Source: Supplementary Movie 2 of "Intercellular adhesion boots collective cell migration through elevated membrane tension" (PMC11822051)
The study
The authors put an artificial, light-switchable adhesion protein, Cph1-PM, on the surface of MDA-MB-231 cells, a human breast cancer line that lacks E- and N-cadherin and has weak cell-cell adhesions. Cph1-PM has an extracellular Cph1 domain on a membrane anchor and no intracellular domain to link it to actin. With its cofactor PCB, it pairs between neighbouring cells under red light and comes apart under far-red light. They test how such adhesions affect cell migration.

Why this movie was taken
It compares a scratch wound in a layer of Cph1-PM-MDA cells with the adhesions off (left, labelled Far-Red) and on (right, labelled Red). Illumination is continuous. Both panels are phase contrast, 10x objective, with no fluorescent marker; in the first frame the open wound is at the top and the cell layer at the bottom. Imaging began about 4 h after wounding, one image every 10 min for 16 h. No clock is printed. Scale bar 100 µm.

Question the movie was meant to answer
How do the cells at and behind the wound edge move over time under each light condition, and do the two differ?

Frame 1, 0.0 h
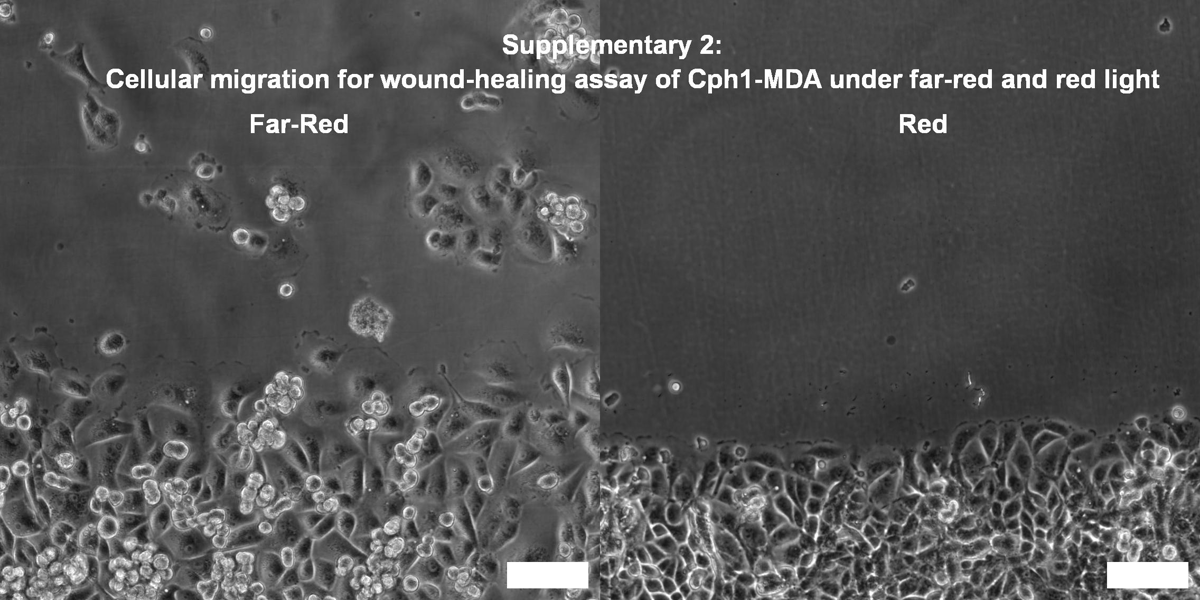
These MDA-MB-231 cells crawl by pushing actin-rich lamellipodia over the substrate and pulling on it through integrins, and a scratch gives them free space to enter. Lacking E- and N-cadherin, they hold their neighbours weakly. Cph1-PM adds a switchable grip: under red light it pairs across cell contacts, but with no intracellular domain it cannot hand force directly to actin. The experiment therefore asks whether outside-only adhesion is enough to change how a sheet advances.

About 4 h after wounding, the two layers already differ. Under far-red, edge cells are broad and flat, with thin lamellipodia reaching into the wound and gaps opening between some neighbours, as expected of weakly coupled cells. Under red, the cells are small, polygonal and tightly packed behind a nearly continuous front, whose margin shows only short protrusions. Adhesion may have produced this compaction during the hours before imaging, but the red layer also looks denser, and crowding alone can make cells compact. The far-red wound also holds single cells and an island, probably left by the scratch or resettled, which could help fill it without migration from the edge. Rounded, phase-bright cells and clusters sit on both layers, more conspicuously under far-red; they may be loosely attached, dividing or dying.

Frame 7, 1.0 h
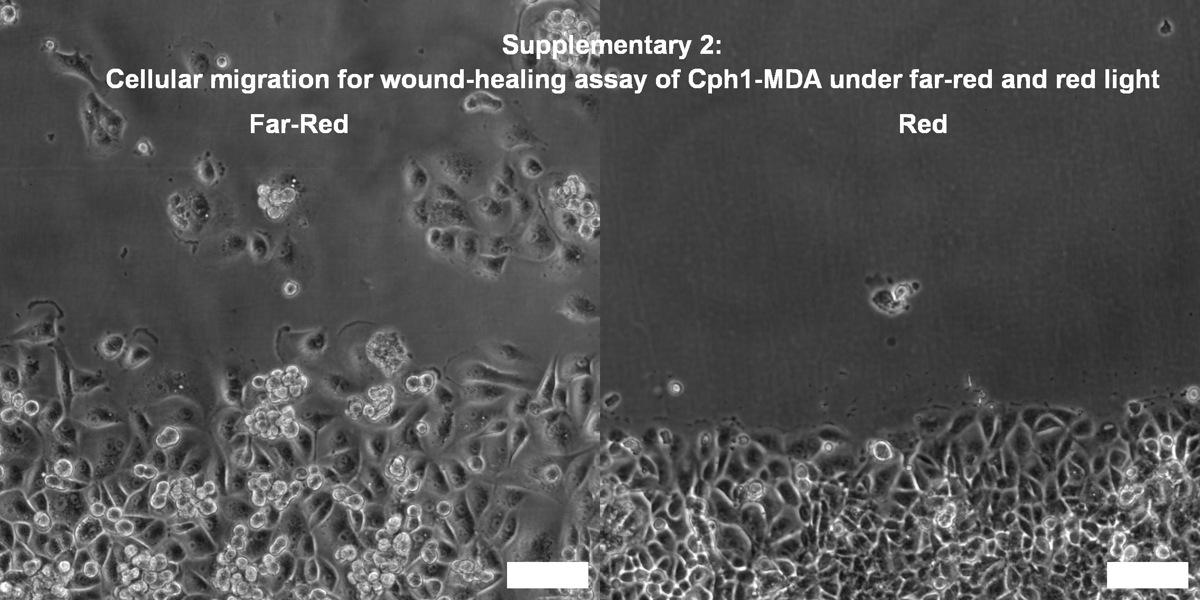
Under far-red, edge cells start to move into the wound as individuals. Several push out broad, curved lamellipodia, and one near the far-left end of the front leads its neighbours by roughly a cell length. Others stretch lengthwise and slide past each other, so the front becomes ragged, as expected when cells pull on the substrate without firm grip on neighbours. Within the wound, a rounded doublet flattens into two spread cells by about 0.5 h, perhaps daughters after division or cells that had only just attached. A granular clump shifts toward the front, probably passively.

Under red, the margin moves forward by roughly 25-30 µm, no less than the far-red front, yet it stays continuous and its cells stay packed. The difference so far lies in how the cells move, not how far; greater cohesion would explain it, but so would higher density. A small cell cluster appears abruptly in this wound at about 0.8 h and begins to flatten by 1 h. Floating cells can therefore resettle, which supports that origin for some of the far-red wound's isolated cells.

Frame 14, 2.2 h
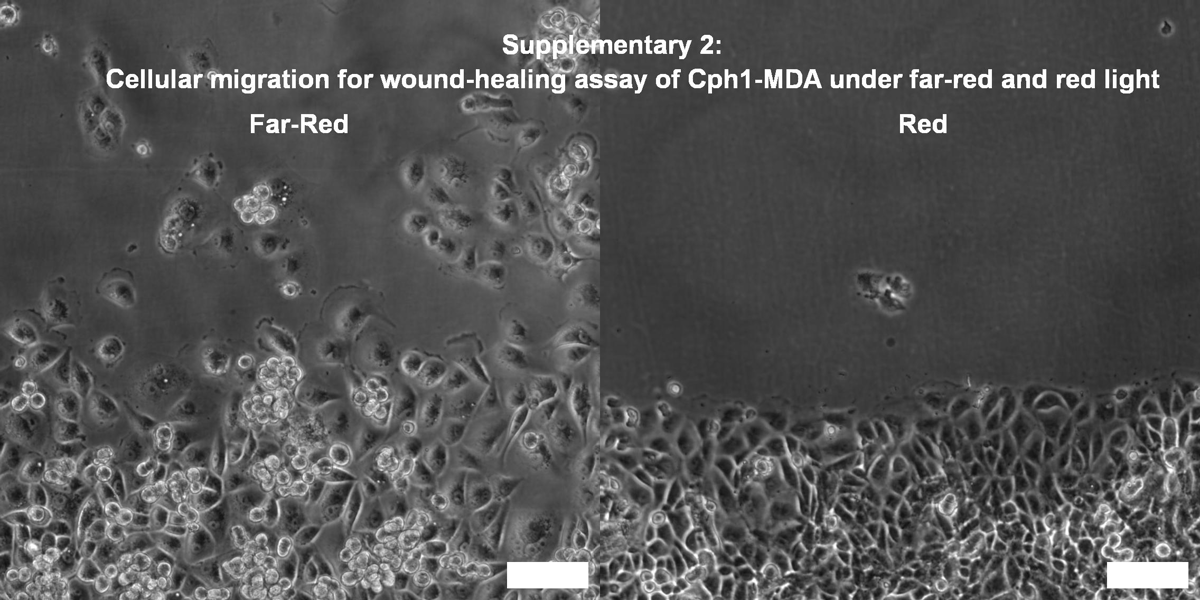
Under far-red, single cells now break away from the front, as expected when a cell's traction outweighs its grip on neighbours. One of two touching cells just ahead of the layer stretches, pulls free and crawls roughly 80 µm into the wound behind a broad lamellipodium, while its partner barely moves. Another edge cell fans out a wide lamellipodium, yet the far-left leader gains little, so advance is uneven and poorly shared. The island's cells also space out slightly. The granular clump leaves the front between 2.0 and 2.2 h and a similar mass appears farther back, too abruptly for crawling; this supports loose, passive attachment.

Under red, the margin advances by about 25-30 µm and stays continuous, with no edge cell escaping. Cells just behind it keep their contacts and move toward the wound at about 20 µm per hour, so followers travel with the front and the advance is not only spreading of crowded cells. Cph1-PM pairing probably restrains breakaway, though density remains a confounder. The resettled cluster spreads further but hardly travels.

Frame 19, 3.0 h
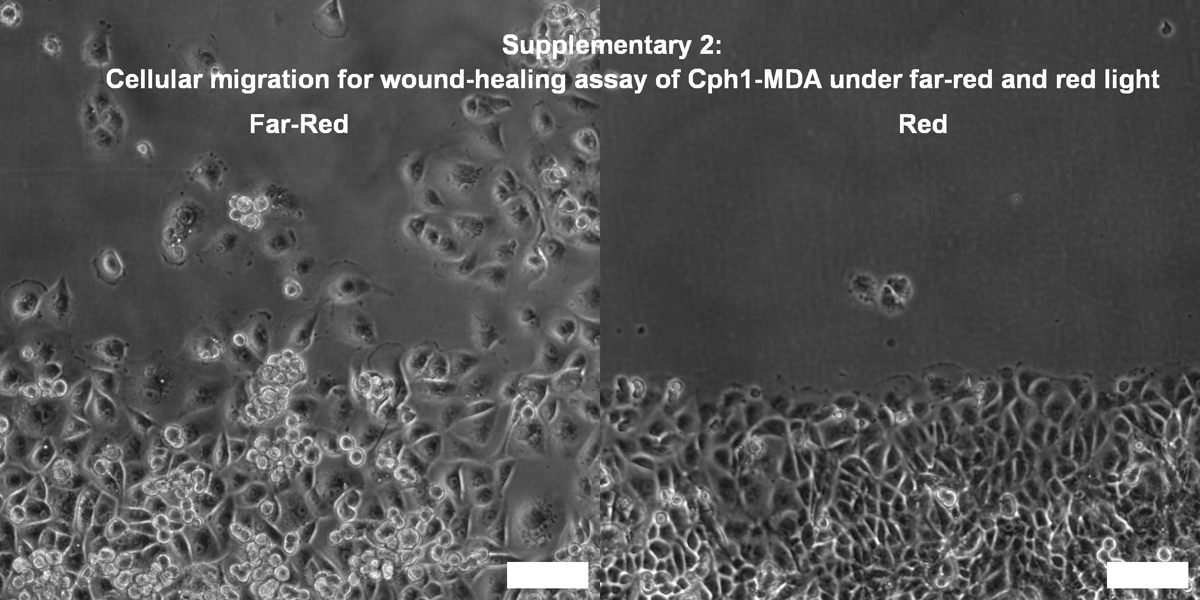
Under far-red, breaking away is becoming the common behaviour at the front, while persistence still varies from cell to cell. The edge cell with the wide lamellipodium crawls about 35-40 µm forward, stretching out a thin process to one side, and clears the layer, with another cell moving up behind it. At the far left, a cell with a broad lamella advances by about 35-40 µm to draw level with a tapered neighbour, and bare substrate opens behind the pair. They touch but move unequally, so contact alone is not coordinating them. The earlier escapee moves only about 30 µm, narrowing and rounding up before extending a fresh rim, probably contracting and repolarising. Another cell enters from the far side of the field, a further possible source of wound filling.

Under red, the margin gains about 20 µm. Its cells extend short, broad lamellae, so they protrude and carry the sheet forward at more than 20 µm per hour, yet none detaches. This fits restraint by neighbours, through Cph1-PM, crowding or both. The resettled cluster separates into two parts but barely travels.

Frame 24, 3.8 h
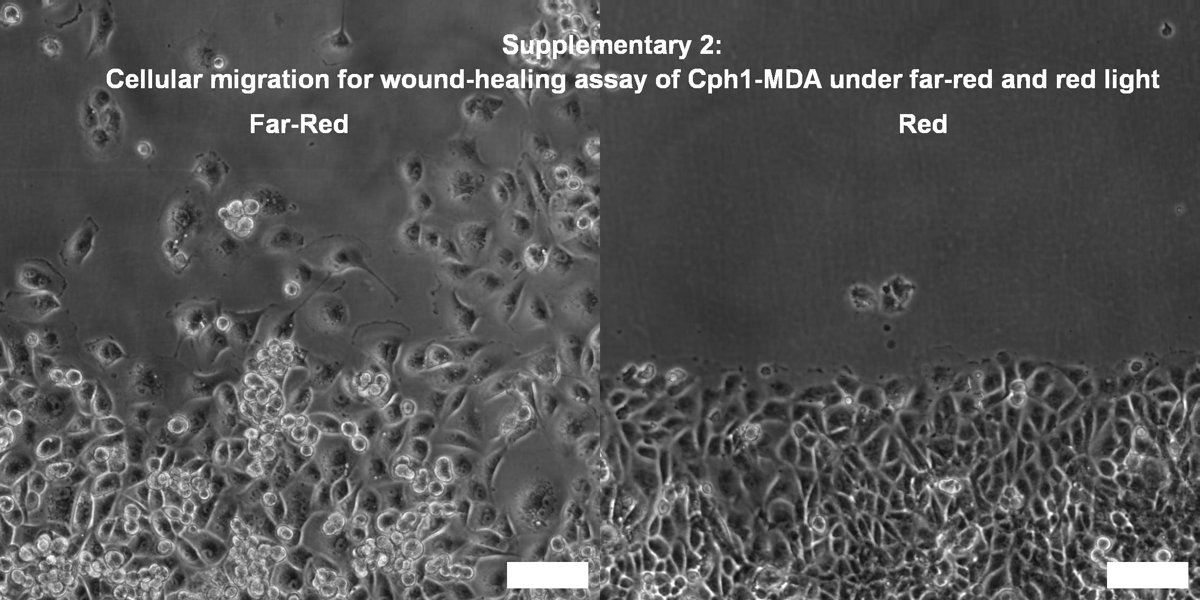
Under far-red, crawling cells advance faster than their rears let go. The cell that cleared the front moves another 30-35 µm into the wound, drawing out two long, thin processes, one to the side and one back toward cells near the front. These are probably trailing tails held by substrate or lingering cell contacts, showing that pull at the leading edge exceeds rear release. The earlier escapee elongates and crawls about 45 µm, largely along the wound rather than across it, so free space does not fix its direction. In the far-left pair, the broad cell pushes ahead while its neighbour swings around behind it; they touch yet rearrange. Beside the large clump, several touching cells move up roughly together, so the far-red front is not purely individual.

Under red, the margin gains about 15-20 µm, extending low lamellae without losing a cell. A cell just behind it rounds up by 3.5 h, possibly entering mitosis. The resettled cluster hardly travels even with open space around it, but its small size and recent attachment limit what that says about adhesion.

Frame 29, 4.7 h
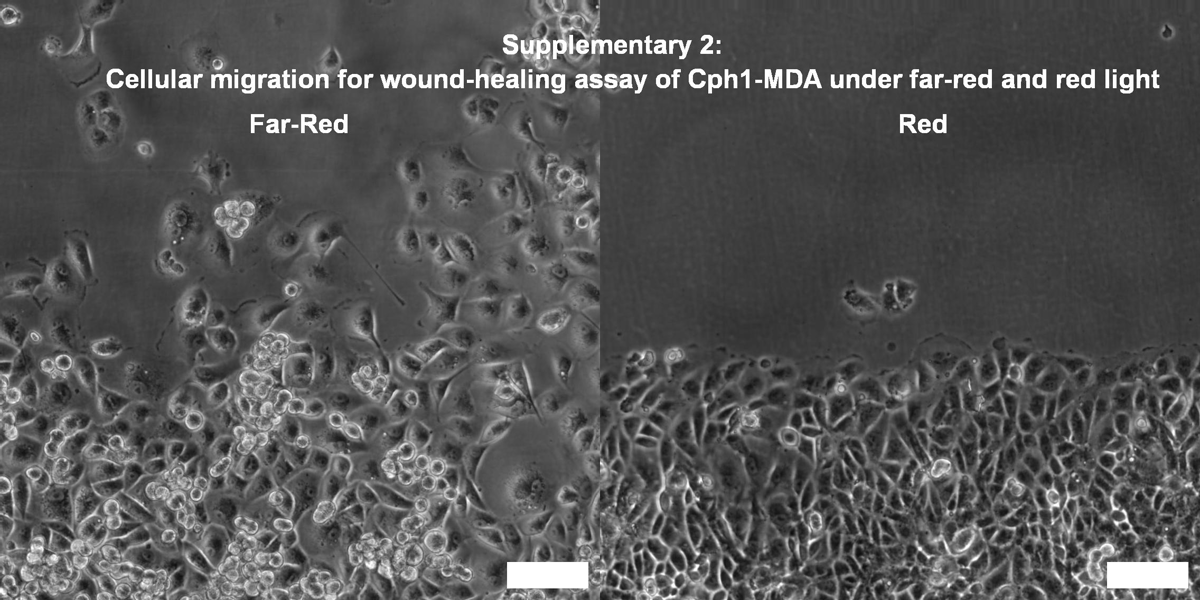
Under far-red, a cell that breaks away stays free to reverse and regroup, as expected when contacts are made and lost easily. The early escapee turns back toward the layer by about 4.2 h and meets the broad far-left cell. By 4.7 h the two lie side by side, with the escapee elongated again and its lamella on the free side. This could be contact steering protrusion away from a neighbour, though one encounter cannot show it. The broad cell's former partner drops out of contact. The cell with two long tails crawls another 35-40 µm; its rear tail is no longer evident, but the side one has drawn out straight to roughly 100 µm, so rear release still lags. Within the layer, a giant flat cell comes to occupy a wider, rounder area, either spreading itself or as neighbours pull away.

Under red, the margin gains about 15-20 µm, with one broader lamella bulging out but no cell leaving. Several cells behind it are rounded, possibly in mitosis. The resettled cluster's two parts stretch toward each other but gain little ground.

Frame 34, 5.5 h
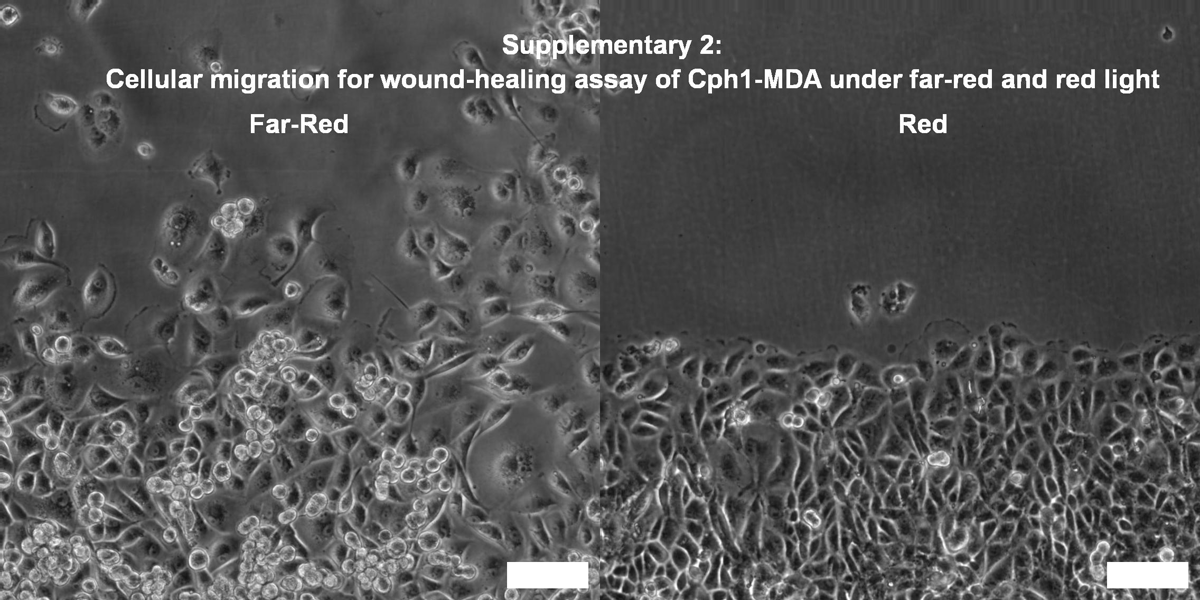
Under far-red, neighbours that meet soon part, and each takes its own direction. The escapee and the broad far-left cell separate by about 5.2 h and move roughly 40-50 µm in opposite directions; the broad cell's lamella now faces away from its former partner. This strengthens the case for contact steering protrusion (contact inhibition of locomotion), though the escapee does not follow its own earlier free-side lamella. Rear release is catching up too: the long side process no longer joins its cell, and a straight strand remains nearby, probably a torn or detached tail. Another edge cell crawls about 45 µm behind a broad lamella, and one from the far side of the wound pulls its body about 65-70 µm after its lamella.

Under red, the margin gains about 15-20 µm, with one broad lamella leading. Two rounded cells behind it become doublets by about 5.2-5.3 h, supporting mitosis: the layer adds cells without losing any from its front. The resettled cluster's parts separate again but hardly travel.

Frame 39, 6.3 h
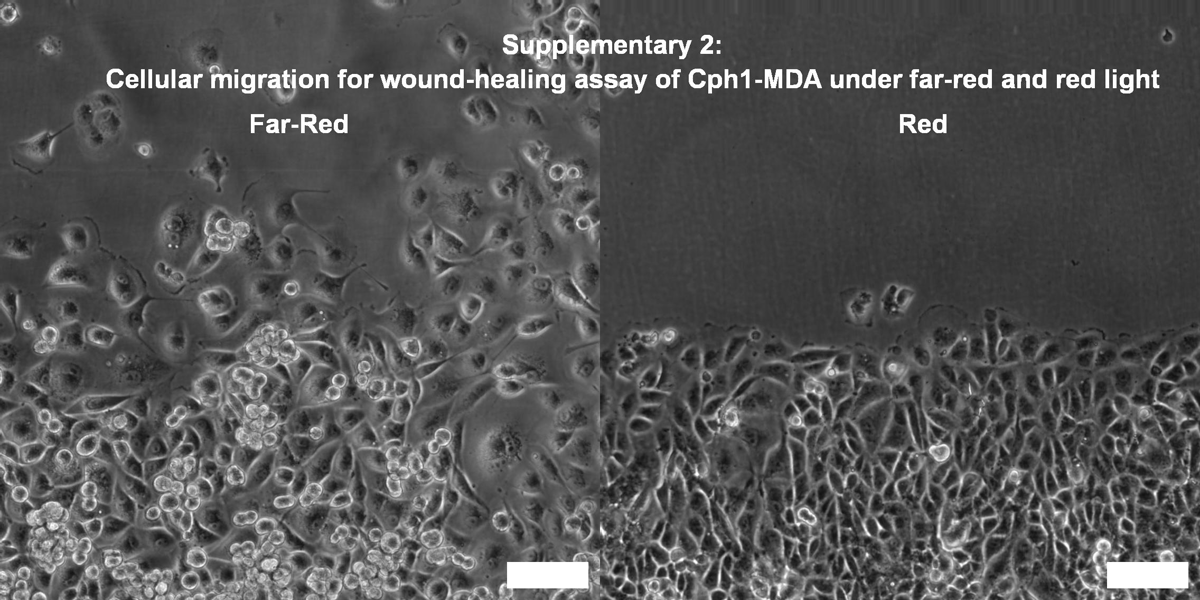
Under far-red, contact still fails to hold cells together, and the direction of crawling keeps changing. Two touching cells at the far left slide past each other and part by about 6.0 h, ending roughly 70-80 µm apart. This repeats the earlier meet-and-part behaviour and fits contact inhibition of locomotion, though random turning could also separate them. The neighbouring cell crawls about 30 µm along the wound behind its curved lamella. A lone wound cell moves about 45-50 µm away from its clustered neighbours and back toward the layer, drawing out a thin tail, so rear release still lags in some cells. Cells entering the gap between the island and the layer now bridge it, so the layer gains ground by joining cells that were already in the wound.

Under red, the margin gains about 10-15 µm, one broad lamella a little more, and no cell leaves. Several rounded cells behind it lose their bright outlines by 6.2 h, probably respreading after division. The resettled cluster barely travels.

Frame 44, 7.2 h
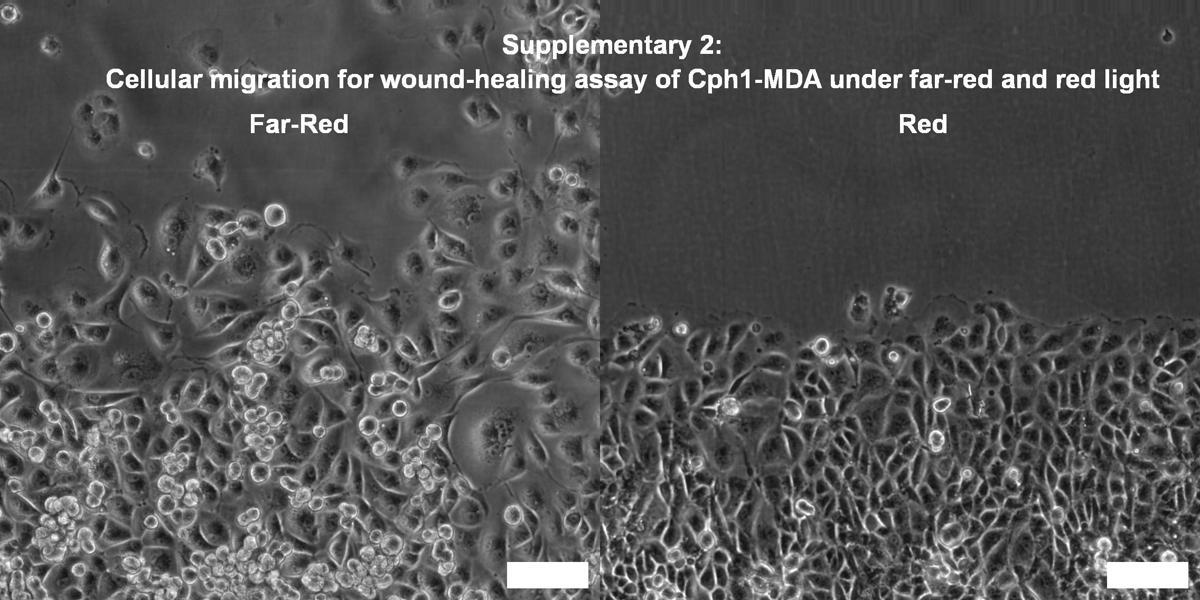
Under far-red, a cell crawling at the wound's edge shows how unreleased rear attachments can limit advance. The cell near the phase-bright clump moves forward while trailing a long tail, rounds up by 7.0 h with that tail still anchored, and by 7.2 h sits about 25-30 µm back along its line. Recoil is likely once it loses substrate grip; the rounding itself could be entry into mitosis or failed adhesion. The lone wound cell also keeps coming back toward the layer, roughly another 45 µm, still drawing its tail from near the clustered cells. At the far left, one cell narrows and crawls about 50 µm mainly along the wound, while its neighbour moves diagonally into it, so headings remain individual.

Under red, the margin gains nearly 20 µm and stays unbroken, nearing the resettled cluster, which barely moves. A cell just behind the front rounds up by 7.0 h, probably for mitosis, without leaving the layer. Both layers round cells up, but only the far-red front sheds them.

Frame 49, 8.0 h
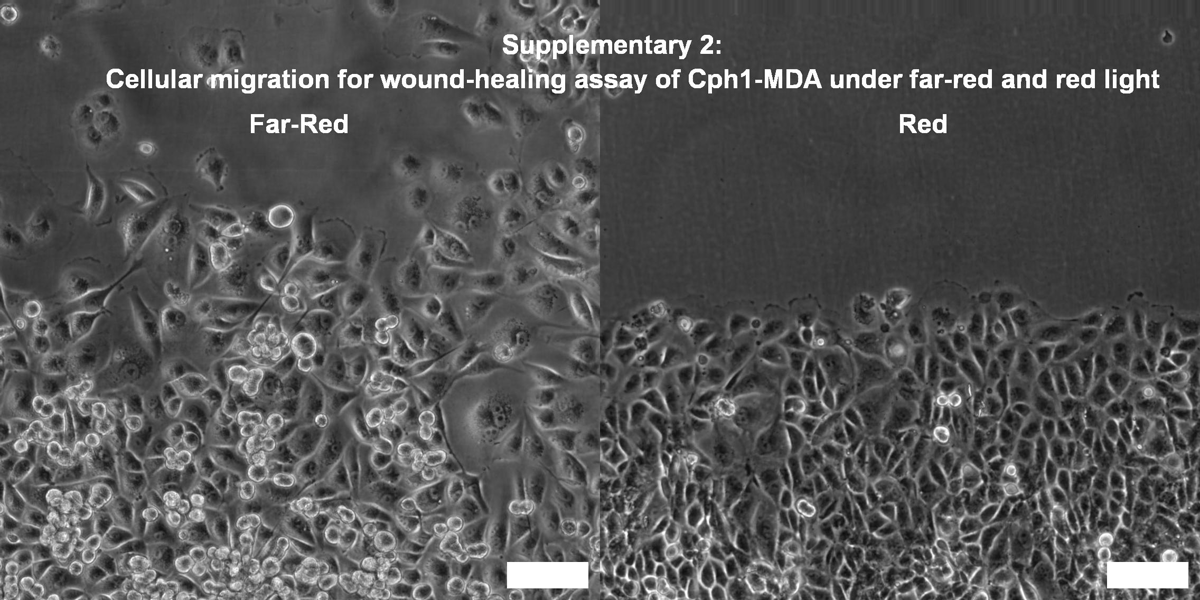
Under far-red, crawling cells now run largely along the wound instead of straight into it. The lone wound cell has shed its long tail, stops coming back toward the layer and turns, moving about 50 µm along the front; an elongated neighbour travels a similar distance the same way without touching it. Shared heading therefore needs no firm adhesion here, though it may be coincidence. Another far-left cell crawls about 50 µm up against a flat granular cell, while a cell behind it draws out a straight process toward it, possibly a contact or tail stretched as the bodies part. A rounded front cell stays round throughout, leaving mitosis or failed adhesion open. The layer has by now absorbed the island and the cells around the wound's bright clump, so its leading boundary has moved further than its own cells have.

Under red, the margin gains roughly 15 µm and reaches the nearly stationary resettled cluster, so the layer comes to the cells, not the reverse. The cell that rounded near the front becomes a doublet by about 7.5 h, and a deeper one by 8.0 h. This supports mitosis: these cells divide in place, adding to the sheet without breaking its front.

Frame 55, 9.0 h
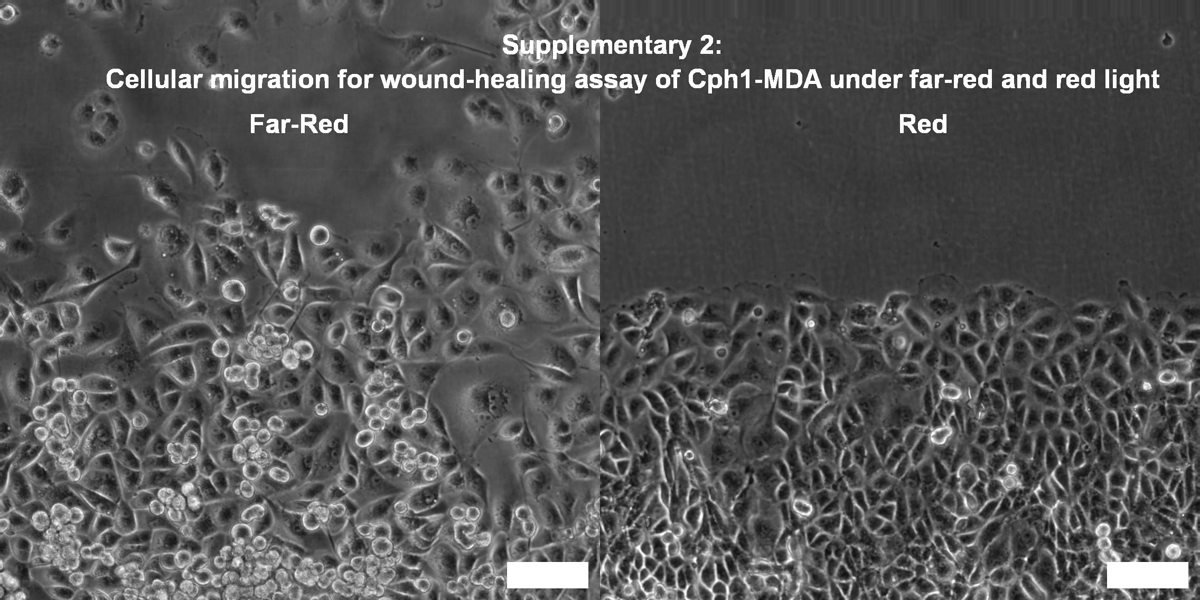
Under far-red, cells at the front also divide, and one earlier uncertainty is settled. The long-rounded edge cell develops a cleft by 8.8 h and becomes two small, irregular, blebbing bodies by 9.0 h, most likely daughters finishing cytokinesis. Its rounding was therefore probably mitosis, not failed adhesion. A spread cell near the large clump rounds up between 8.7 and 9.0 h, perhaps to divide too. The two wound cells that had been heading the same way now diverge: the lone one turns back toward the layer by roughly 70-80 µm and contracts, while its neighbour appears to move outward by a similar distance. Their shared heading was thus transient, as in uncoupled crawling. The long straight process at the far left persists, so some tails or contacts resist release for an hour.

Under red, the margin gains about 15 µm and draws level with the resettled cluster, with low lamellae reaching past it. Rounded cells stay embedded and none escapes: cells probably still pull forward, but the layer moves as a unit, with crowding still an alternative to Cph1-PM pairing.

